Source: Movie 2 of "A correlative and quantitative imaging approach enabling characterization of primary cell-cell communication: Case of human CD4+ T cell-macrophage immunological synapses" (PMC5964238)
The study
The authors combine live calcium imaging, cell tracking and later immunostaining to study contacts between primary human blood CD4+ T cells and macrophages grown from monocytes of the same donor.

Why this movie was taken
It compares T cells perfused over macrophages left untreated (left, -sAg) or pre-pulsed with bacterial superantigen (right, +sAg), which can crosslink MHC class II to T cell receptors. Cells are from Donor B; the exact superantigen (SEE alone or an SEA/SEB/SEE mix) is not stated for this file. Macrophages carry CFSE (grey to white). T cells carry Fura-2, shown as a false-coloured 340:380 ratio (display range 0.5-2.0; red or white means high calcium). Track lines are coloured by each T cell's maximum ratio: green up to 0.5, white 0.5-1.0, red 1.0 or more. Widefield, one image per 10 s, about 20 min; clock in min:s. Injection creates fluid flow that slows with time. Scale bar probably 50 µm.

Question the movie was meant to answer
How do T cell calcium and movement over macrophages compare with and without superantigen?

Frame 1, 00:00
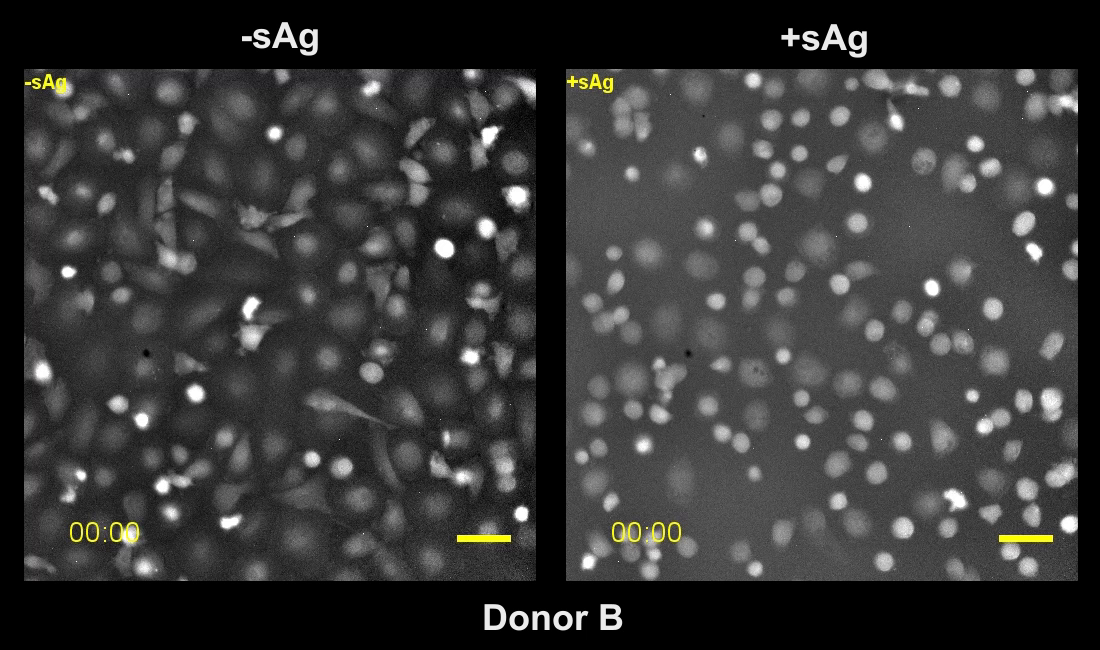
The system is a human antigen-presenting surface waiting for T cells: macrophages carry MHC class II, and CD4+ T cells from the same donor normally crawl over such cells, sampling them through the T cell receptor. Because the donor is shared, most contacts with untreated macrophages should be brief and leave the T cells unstimulated. Superantigen bypasses peptide specificity by bridging MHC II to particular receptor Vβ families, so it can engage a sizeable fraction of T cells. In other work, such engagement drives PLCγ1 and IP3 signalling, calcium store release and Orai channel entry, often with a stop signal that holds the T cell at a synapse. Fura-2 ratio and tracks will test both responses.

At this moment only CFSE-labelled macrophages are evident in both fields; no Fura-2-positive T cell or track has appeared, so this is the pre-contact baseline. The untreated macrophages are varied, with broad flattened cells, spindle-shaped cells with tapering processes, and compact bright cells. The superantigen-pulsed ones are mostly rounder and more separate. That may reflect the treatment, but well-to-well differences in adhesion or health are equally possible, and could themselves affect T cell contact. CFSE brightness reports dye load and cell thickness, not activation.

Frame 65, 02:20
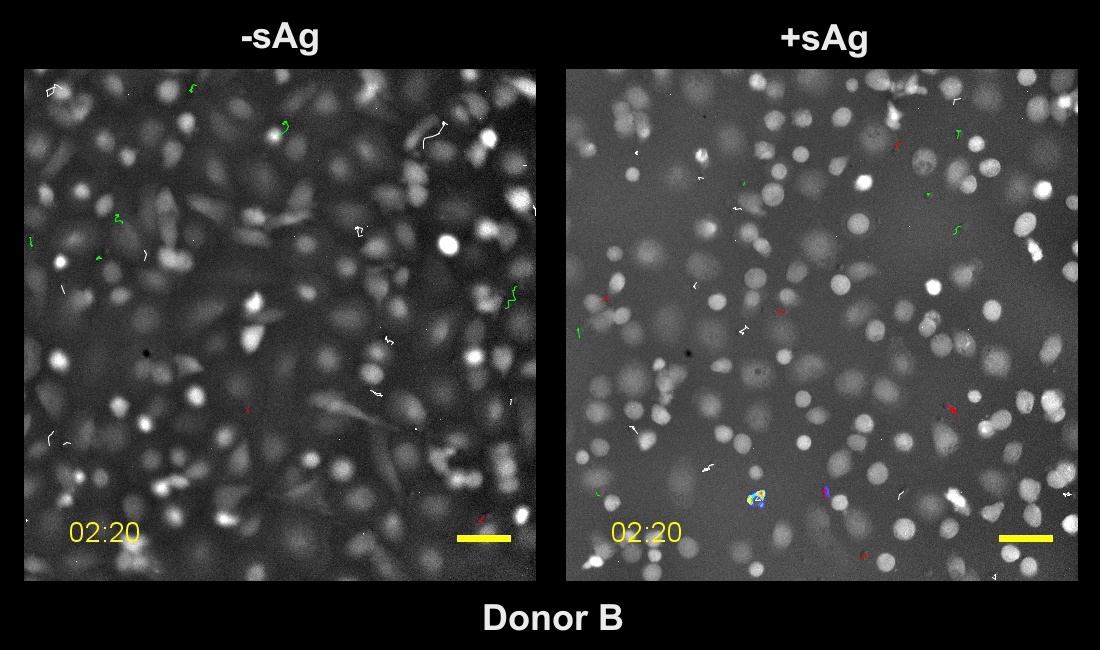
T cells are now arriving over both macrophage layers, and the first clear calcium response is in the superantigen field. There, a tight group of T cells settles with a mostly low Fura-2 ratio at 01:30, is intermediate to high by 01:40 and near the top of its range by 02:00, with almost no displacement to 02:20. So fast a rise fits stored calcium release followed by Orai entry, but the group sits about 10 µm from the nearest CFSE-labelled cell body. It may be touching a thin, unseen macrophage process, or responding to signals passed between clumped T cells. The patchiness may come partly from movement between the 340 and 380 exposures. A second T cell, close to another macrophage, goes from low at 01:50 to intermediate at 02:00–02:10 and back to low by 02:20, a brief pulse that suggests an unstable first contact.

About five tracks reach the top calcium class with superantigen and two without, too few to separate the conditions. Most tracks are short in both fields, the longest over untreated macrophages, but flow still contributes to movement. Macrophages largely hold position, so they remain attached during injection.

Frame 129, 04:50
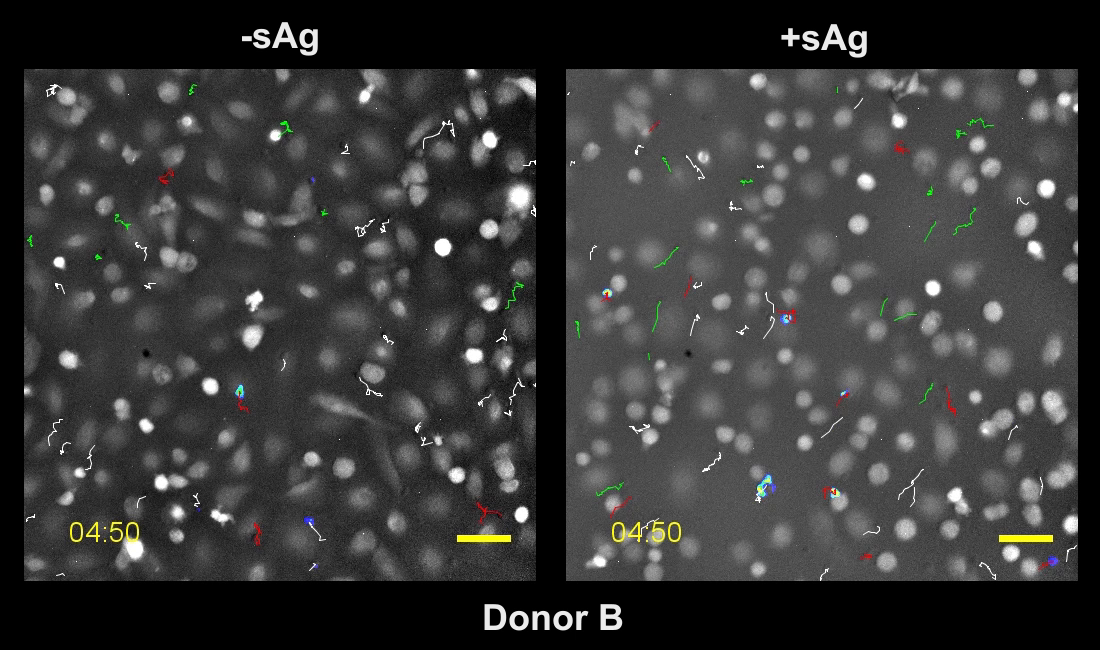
Superantigen is now engaging several T cells separately, and some of the calcium rises are being sustained. The T cell that pulsed briefly rises again from 02:30, becomes high by about 03:10 as it settles against its macrophage, and is still high at 04:50. Two others go from low at 03:10 to high by 03:20 and 03:30; the first of these nears the top of the display range at 03:30–04:10 and has partly fallen by 04:50. The first responding group stays elevated while shifting about 20 µm until it abuts the nearest macrophage, so its calcium rise came before the visible contact and did not stop it at once. The near-fixed position of the single responders does fit a stop signal, and persistence fits Orai entry after store release, though neither synapse nor channel is resolved.

Over untreated macrophages, one T cell reaches an intermediate ratio at 04:40–04:50 and another stays low from 03:40, so responses there are rarer but not absent. Top-class tracks number roughly eleven with superantigen and four without. Some were coloured before any visible rise, so they probably report whole-track maxima. Many low-calcium superantigen tracks run straight and similarly oriented, suggesting flow drift more than crawling.

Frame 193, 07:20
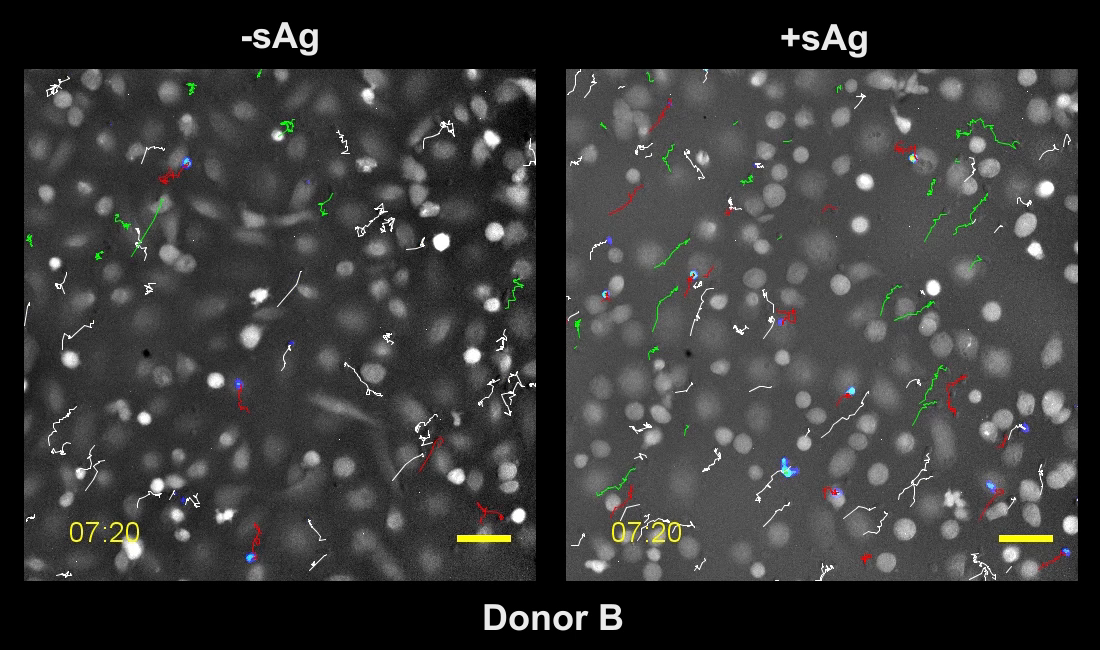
Superantigen is recruiting additional T cells while several earlier responders come down from their peaks. Another T cell moves beside a macrophage, reaches an intermediate ratio by about 06:20 and is high at 07:20; a second goes from low at 05:40 to high at 06:00, then eases to intermediate. Three T cells high at 04:50 are now lower yet remain near the same sites, consistent with calcium falling toward a plateau or oscillating as pumps oppose Orai entry. Holding position evidently does not require peak calcium. The first responding group stays elevated, but its brightest patches have faded and it has shifted a further 25 µm or so, by crawling or residual flow.

Untreated macrophages are now eliciting calcium too, more weakly. The intermediate cell falls by 05:20, rises again at 07:00 and is low at 07:20; its disappearance at 05:40 coincides with some defocus. At least four other T cells there reach intermediate ratios between 05:40 and 07:20, two only briefly and two still raised, so signalling without superantigen is recurrent rather than confined to one cell. Others meander, which looks more like active scanning than drift. Top-class tracks now number about sixteen versus five, and about eight T cells read intermediate or higher with superantigen against two or three without.

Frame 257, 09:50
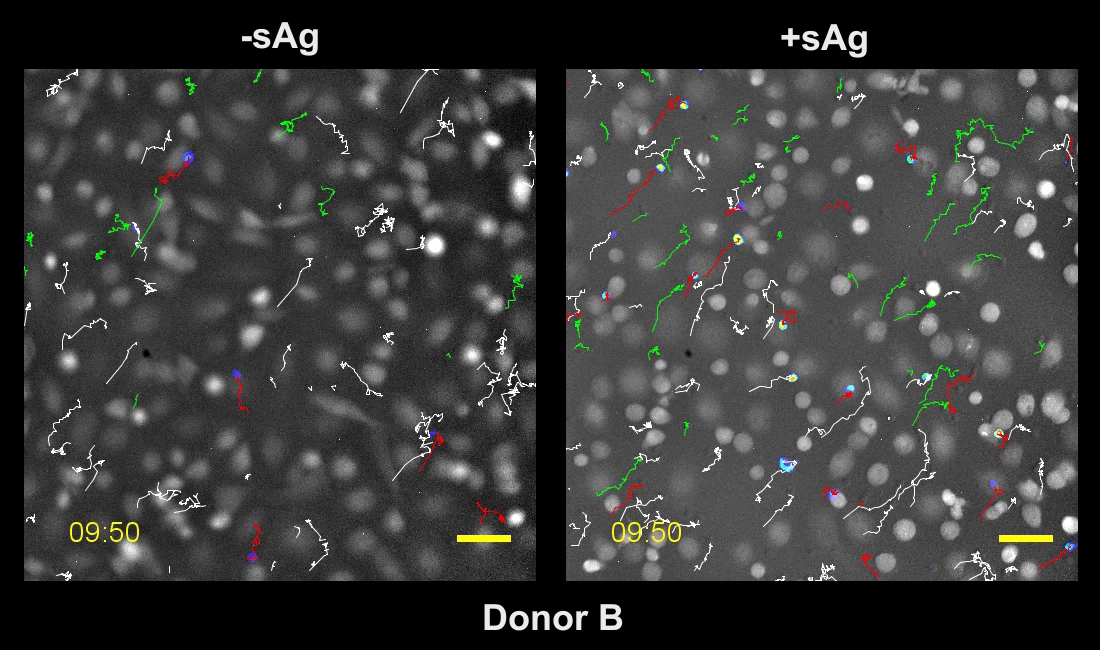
Superantigen is now producing a more widespread calcium response: about fourteen T cells read intermediate or higher at 09:50, against about eight at 07:20, and half of them carry the highest patches. The T cell in a tightly coiled track, one of the early responders, fires again from low after 09:00 with little displacement, as expected if a held contact can restart signalling. Two others first travel roughly 45–55 µm, turn high at 08:40 and 09:20, and then scarcely move, so arrest and the calcium rise come together in these cells. Their path follows the shared drift direction, so flow may have carried them until a macrophage with enough superantigen caught them. One bright cell's track stays in the middle class, so tracks probably score whole-cell averages. The first group remains elevated almost in place.

Without superantigen, one T cell beside a compact, bright macrophage pulses repeatedly: intermediate at 07:50–08:00, low at 08:10, high at about 09:00 and low by 09:30. Another peaks near 08:00 and falls by 08:40, while a third, beside a dimmer macrophage, stays intermediate throughout, easing by 09:50. Weak self-recognition or spontaneous Orai activity could explain this; in other work, human T cells show calcium episodes with pauses even without antigen (PMC5747518). Top-class tracks number about twenty versus five.

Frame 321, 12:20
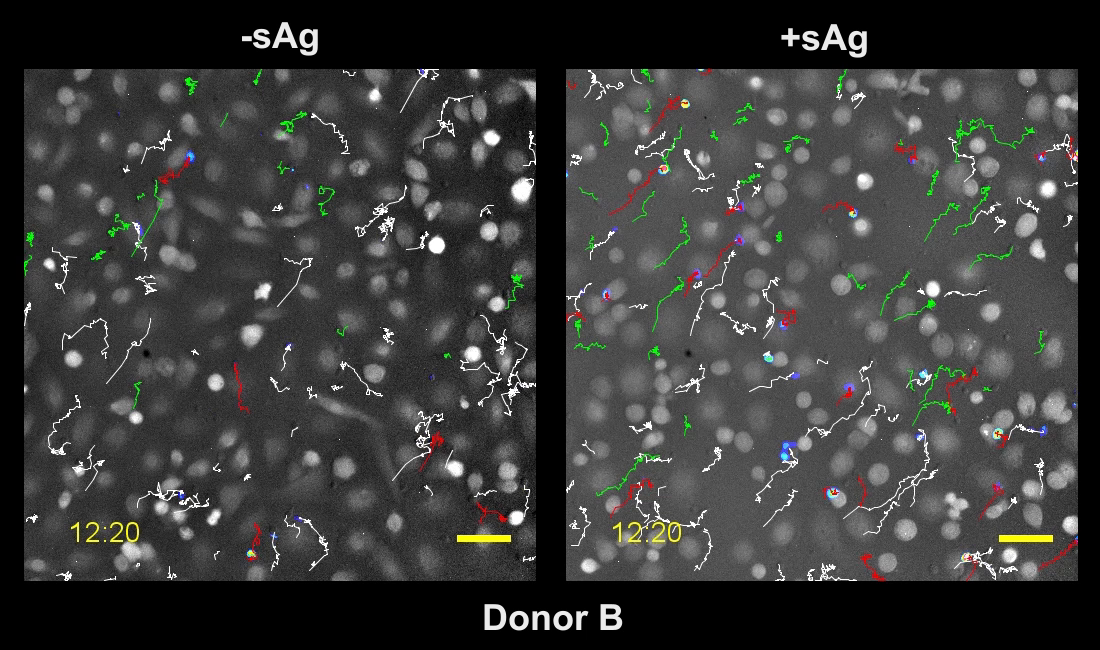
Superantigen-exposed T cells are now diverging: some hold high calcium, others decline without leaving, and new ones join. Two near the top of that field became high around 10:00, after their tracks had covered about 45 and 65 µm, and remain high at 12:20 with almost no further displacement, as expected if continued receptor engagement sustains Orai entry and holds the cell. Two others high at 09:50 are low by 12:20 at the same sites, so adhesion probably outlasts peak signalling; calcium clearance or oscillation could explain the fall. The clustered first responders have also dropped to mostly low ratios. Meanwhile T cells near the bottom edge become high, so the population is not synchronised. The number at intermediate or higher has levelled off at roughly thirteen to seventeen.

Untreated macrophages also support repeated and sustained responses. The T cell that peaked near 08:00 rises again by 11:10 and is intermediate to high from 11:30 to 12:20, nearly stationary. The T cell that had stayed intermediate since 07:00 peaks at 11:20–11:40 and falls back to intermediate. Self-recognition or adhesion signalling are possible causes. Top-class tracks number about twenty-two versus five, so superantigen chiefly makes strong responses more common.

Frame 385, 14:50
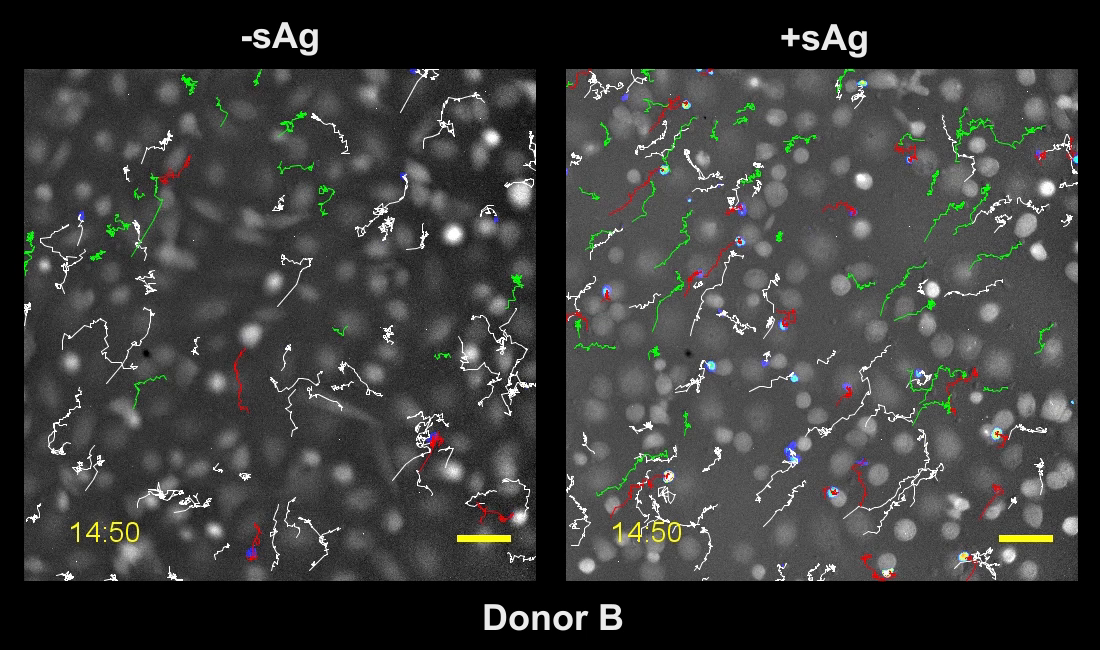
Superantigen is keeping some T cells signalling while re-engaging or newly engaging others. The strongest new response is at the lower left: a T cell whose low-calcium track has already covered about 60 µm goes from intermediate at 12:30 to the top of the range by 12:50, and stays there to 14:50 almost in place. The two upper responders, one lower cell and another toward the right edge also still carry high-ratio patches after several minutes, supporting continued receptor engagement with Orai entry. A cell whose calcium was low at 12:20 is high at 12:40, low again by 13:40 and raised at 14:50 at the same site, and the coiled-track cell is raised again too, so declines need not end signalling; oscillation is likely, and in other work calcium oscillates more often in synapse-forming T cells (PMC7084896). The first cluster stays mostly low.

Without superantigen, the near-stationary lower responder falls by 13:00, recovers to high by 13:40–14:20 and is low at 14:50. The first of these falls occurs in sharp focus, so it is a genuine oscillation, while the second coincides with softening focus. The untreated cell that pulsed at 04:40 and 07:00 has meanwhile travelled about 65 µm, mostly low, and reaches a bright macrophage by 14:10; its ratio is still low at 14:40. No clear additional top-class track appears there, leaving about five against more than twenty.

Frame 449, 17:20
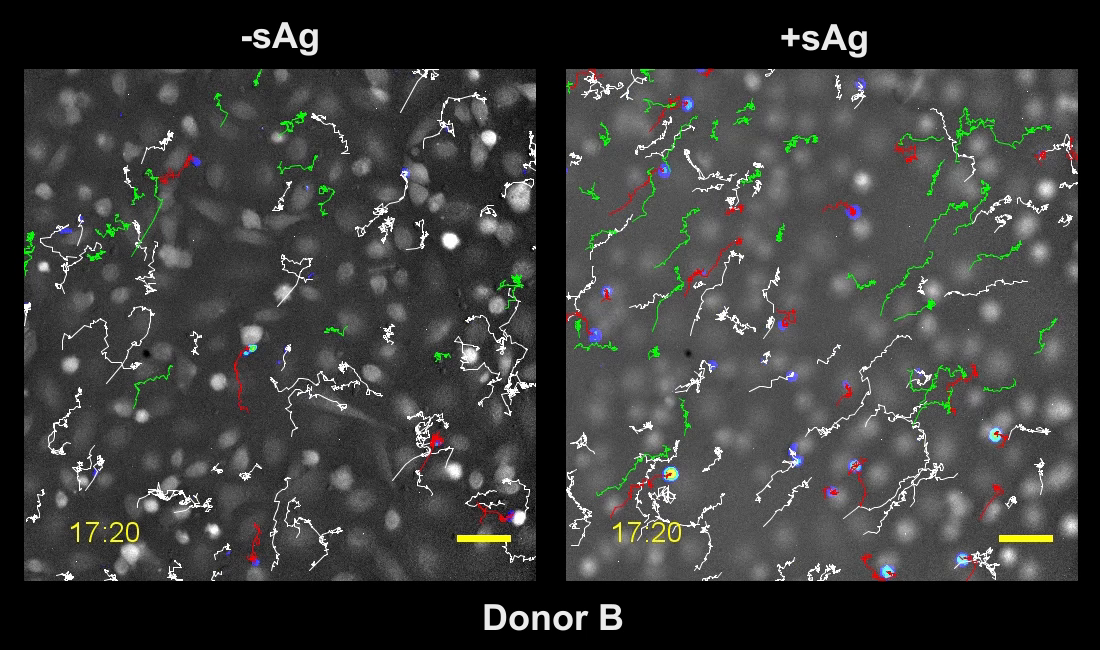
Untreated macrophages can also support a sustained T cell calcium rise, after a delay. The T cell that reached a bright macrophage by 14:10 is still low at 15:10, intermediate by 15:40, and at a higher intermediate level from 16:10 to 17:20, almost without moving from the macrophage's edge. Here arrest precedes the calcium rise by about 90 s, the opposite of the first superantigen group. Slow accumulation of weak self-MHC or adhesion signals, followed by Orai entry, is a plausible explanation, but a synapse is not resolved. Most other visible T cells there are low, though the lower responder briefly reaches intermediate at about 17:00.

With superantigen, T cells at the lower left, lower right and bottom edge keep raised ratios at almost fixed sites, and both upper responders still hold intermediate to high ratios at 17:00, all consistent with prolonged receptor engagement. Some sixteen to twenty T cells read intermediate or higher from 15:00 to 17:00, the most so far. The superantigen field then slips out of focus at 17:10–17:20, enlarging the T cell signals and lowering their ratio together, so the apparent fall at 17:20 is not a calcium decline. Top-class tracks show no clear additions.

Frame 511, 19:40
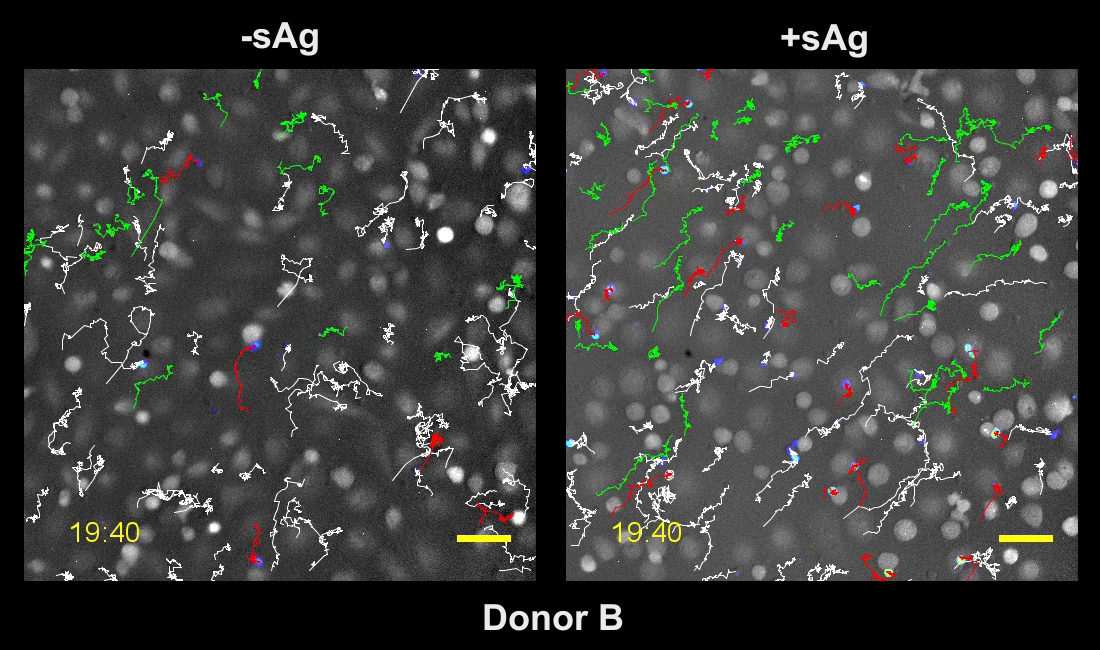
Superantigen is still holding many T cells in raised-calcium states at nearly fixed sites as the movie nears its end. With focus restored at 17:30, both upper responders are again intermediate to high and remain at least intermediate to 19:40, continuous with their state before the blur. The lower-left and bottom-edge responders retain small high-ratio patches, and a left-edge T cell reaches intermediate values by 18:10 and stays there, all consistent with continued Orai entry. One middle-field cell pulses to intermediate or higher at 17:30–18:10 and falls again without leaving.

Without superantigen, the T cell held at the bright macrophage falls to low by 18:10 yet stays attached, and partly recovers to low-to-intermediate by 19:30, so contact again outlasts a dip in calcium. Another T cell, stationary and low since about 14:00, becomes intermediate by 18:40 and remains so, probably from weak self-MHC or adhesion signalling.

Top-class tracks remain about five against more than twenty. Superantigen cells that fired after travelling have moved only a few µm since, whereas several long low-calcium tracks in the same field lengthen by another 12–42 µm between 10:00 and 19:00. In this donor, superantigen makes strong calcium responses more common, and they often coincide with arrest; a universal stop signal is not shown, and early flow confounds speed.

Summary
CD4+ T cells sample macrophages through the T cell receptor, and superantigen can crosslink that receptor to MHC II. In other work this releases stored calcium and opens Orai channels, which Fura-2 reports as a raised ratio. At 00:00 only macrophages are evident. With superantigen, the first T cells rise between 01:30 and 02:00, several respond separately by 04:50, and about fourteen read intermediate or higher by 09:50. The number then levels off, mostly between eleven and twenty, to the end. Responses are not synchronised: some cells stay high for ten minutes, others fall and fire again in place, and new ones join. The widespread dip at 17:20 is defocus. Over untreated macrophages, usually no more than five T cells are raised at once. Most of these pulse repeatedly, one stays intermediate from 07:00 to 12:30, and one that pulsed at 04:40 and 07:00 travels, docks at a bright macrophage by 14:10 and rises about 90 s later. Self-MHC, adhesion or spontaneous Orai signals may explain these; human T cells show calcium episodes with pauses without antigen (PMC5747518). Many T cells there meander, though early flow contributes to movement.

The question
The movie answers the calcium part fairly clearly for this donor and the movement part only partly. Strong responses are more common with superantigen: top-class tracks number roughly eleven versus four at 04:50, twenty versus five at 09:50, and over twenty versus five at 14:50 and 19:40. T cells at intermediate ratio or above number about fourteen versus one at 09:50 and about nineteen versus none at 14:50, when the untreated field is slightly soft. These are not fractions of all T cells, and tracks appear scored by whole-track maximum. The paper's movies of Donors A and C show the same direction. For movement, five superantigen cells travelled about 45–75 µm, fired, and then moved only a few µm more, while several long low-calcium tracks in the same field kept lengthening. This supports arrest of the responders, but their travel follows the drift direction, the first group rose before visible contact and then moved, and some untreated responders also stay put. Flow, defocus, different-looking macrophages and one field per condition prevent a firm claim about speed or a universal stop signal.

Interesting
1. T cells hold position after calcium falls, and can fire again there, in both conditions: the untreated cell at the bright macrophage is low at 18:10, still attached, and partly recovers by 19:30. Adhesion may outlast peak signalling and allow oscillation. Fairly sure, since some falls occur in sharp focus. Test with autofocus, faster imaging, LFA-1 blockade and staining for LFA-1 and actin at the contact.

2. Some superantigen T cells travel before firing and stop as calcium rises: two turn high at 08:40 and 09:20, two around 10:00 and one at 12:40. They may need enough ligand, or be carried by flow until a macrophage catches them. The sequence is clear, the cause is a guess. Test by titrating superantigen, typing Vβ, stopping flow and imaging contacts at higher resolution.

3. Superantigen-pulsed macrophages are rounder and more separate already at 00:00. In the Donor A and C movies most macrophages look rounded in both conditions, so a well difference is at least as likely as an effect of pulsing. The difference here is clear, its cause is not. Test with replicate wells, before-and-after imaging, viability dye and mock pulsing.

